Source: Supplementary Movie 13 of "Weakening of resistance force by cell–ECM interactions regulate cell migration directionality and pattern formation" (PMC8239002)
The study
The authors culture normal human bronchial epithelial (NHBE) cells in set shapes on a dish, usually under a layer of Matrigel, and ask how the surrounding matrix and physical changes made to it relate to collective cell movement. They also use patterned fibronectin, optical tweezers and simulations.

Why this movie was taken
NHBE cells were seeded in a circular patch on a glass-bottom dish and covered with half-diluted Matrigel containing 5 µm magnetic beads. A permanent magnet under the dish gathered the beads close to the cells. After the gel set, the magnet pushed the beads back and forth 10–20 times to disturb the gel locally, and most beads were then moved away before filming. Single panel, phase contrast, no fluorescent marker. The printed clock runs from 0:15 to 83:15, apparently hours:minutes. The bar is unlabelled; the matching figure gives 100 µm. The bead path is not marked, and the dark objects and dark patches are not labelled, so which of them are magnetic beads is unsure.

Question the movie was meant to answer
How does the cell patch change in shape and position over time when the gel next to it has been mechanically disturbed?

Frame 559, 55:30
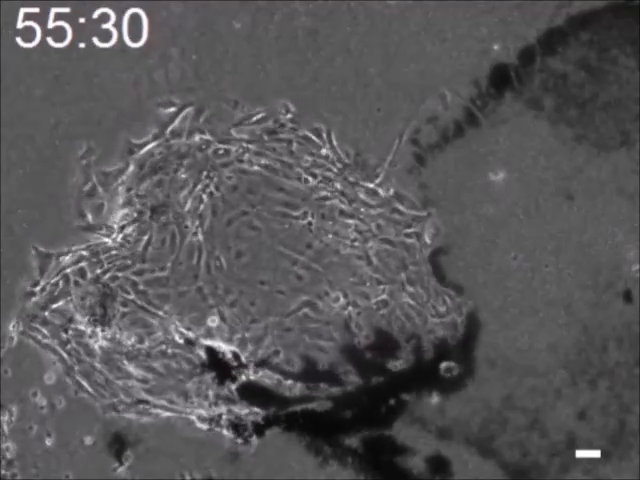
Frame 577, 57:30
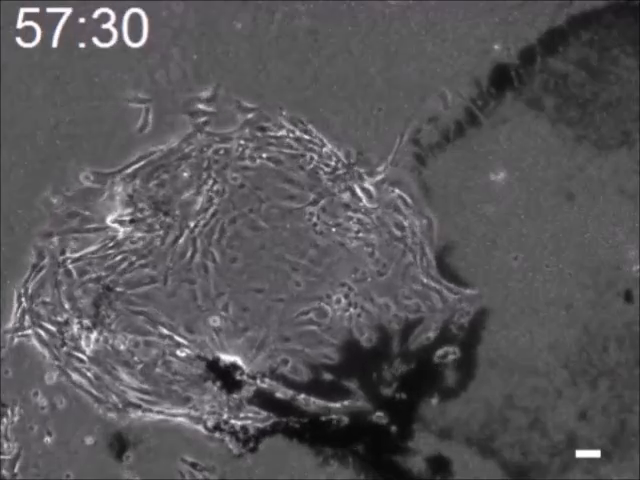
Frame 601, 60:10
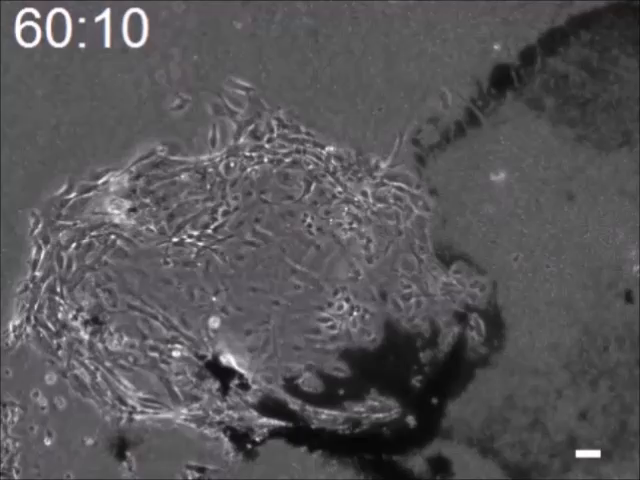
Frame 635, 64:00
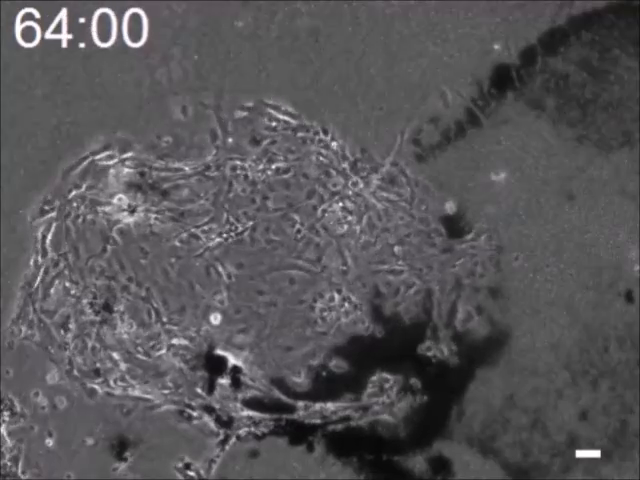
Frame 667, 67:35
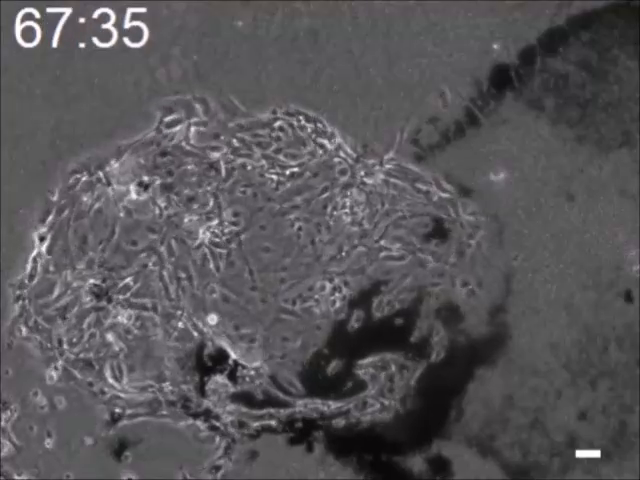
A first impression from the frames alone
A bright sphere stays almost fixed for about 28 h while the sheet streams past it in both directions. Seen: a round, ringed body is present by 54:50 and remains to the end. Its net shift is only roughly 50 µm, slow and toward the rear. A cell cluster in the same sheet moves roughly 100 µm rearward (62-69 h) and then about 150-180 µm forward (69-83 h), so during the last swing the sphere drifts slightly against the sheet. Its look changes from a ring to a solid bright spot between about 67:35 and 71:20. Inference: it is held by the gel above or the glass below, perhaps an extruded cell lodged in Matrigel. If it is in the gel, its opposite drift could be the gel's reaction to cell traction, and the ring-to-spot change could be a shift in height. The notes do not mention this body, and it offers an internal reference for separating sheet motion from gel motion.

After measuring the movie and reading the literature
A round body stays put as cells stream past
In a gel-covered sheet of airway cells, one bright round body, probably a cell that left the sheet, moves about a third as fast as the cells around it for over a day, and a few bright spots in gel-covered movies without magnetic beads do the same.

Tests that would identify the body, a z-stack, a viability dye and tracers in the gel, cannot be run here. What follows is about motion; identity is inference.

Airway cells confined under Matrigel slide and swirl as a sheet. Near 54 h in Movie 13, granular material at the edge of a bead-laden cell mass becomes a ringed sphere within about an hour. It stays to the end at 83 h. It shifts about 50 µm, more than the static marks move, while neighbouring cells travel at 14-21 µm/h against about 5 µm/h. Kymographs show cell streaks bending past a nearly straight sphere streak. A cluster inside the sheet, measured the same way, gives a gain of 1.03.

The claim that the sphere drifts against the sheet is not supported. The reader's comparison cluster lies about 560 µm away. Against its own neighbours the signs are mixed: in x they agree in 3 of 7 windows and differ in 4, and no significant negative correlation appears. Recoil is unlikely but not excluded. The change from ring to solid spot is real and gradual, without a matching change in static marks; a height change or condensation could both cause it.

A blind scan of long-lived bright spots asked how common this is. Under gel, 15 of 98 tracks moved at under half their neighbours' speed, in all three gel movies, two of them without beads; without gel 0 of 22 did. The difference is suggestive (p = 0.07), from one culture without gel, and tracks within a movie are not independent. Most spots under gel still ride with the sheet. The closest look-alike, in Movie 5, lasts 88 h and also turns from ring to solid. Magnetic beads are therefore not required.

The simplest reading is a rounded, probably dying cell that left the sheet and is held by the gel. A cell trapped against the glass is a serious rival, because polarity is reversed under Matrigel. The sphere is larger than most loose cells nearby (5 of 27 reach 40 µm), so it could be a small clump.

The paper does not mention it; Fig. 6 and Supplementary Fig. 4 stop at 52 h. Extrusion above or beneath epithelia is known, and beads have been used as tracers in overlay gels. What is left is a measured, weakly coupled landmark: real, and fairly ordinary.

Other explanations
(1) Cell trapped between sheet and glass, about 22%. FOR: reversed polarity under Matrigel (integrin β4 on gel side, Crb3 lower) would send apical extrusion down. AGAINST: no direct evidence either way. (2) Gel recoil moving the body against the sheet, about 8%. FOR: opposite x signs in 4 of 7 windows. AGAINST: the reader's comparison cluster is about 560 µm away; no significant negative correlation with neighbours. (3) Bead clump, bubble or inanimate debris, about 10%. AGAINST: beads are 5 µm and dark in clumps, the early bubbles are black and vanish within hours, and the body arises among cells. FOR: no marker shows it is a cell. Stage drift is excluded; global focus change is unlikely for ring-to-spot, while a height change of the body and condensation stay open.

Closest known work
Nearest opened: PMC4337653 (passages): cells extruded apically, or basally beneath epithelial layers; same kind of event, but no gel cover and no tracking against a streaming sheet. PMC4149355 (passages): 2 µm latex beads in a gel over MDCK cells show gel deformation; same tracer idea, but no extruded cell as marker. PMC8239002 (source, opened): same culture, body not mentioned. PMC7349681 and PMC11378474: extrusion reviews, abstracts only. Left as new: only the measured weak coupling of such a body under a gel cover.

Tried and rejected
Stage drift. Motion against local tissue: signs mixed, no significant correlation. Global defocus. Early spot of Movie 13: ratio 0.40, then two-lobed and ring-like near frames 231-241, identity unresolved. Another bright object beside the sphere, from frame 527, moves with the sheet (gain 1.14). Movie 5's coarse-step tissue totals in a check may alias; checks use finer steps and keep the slow ratios. One no-gel spot read gain 0.06; its end point disagrees with the fine track of a check, which moved about 217 µm, so it was a tracking loss. A check gave no output.

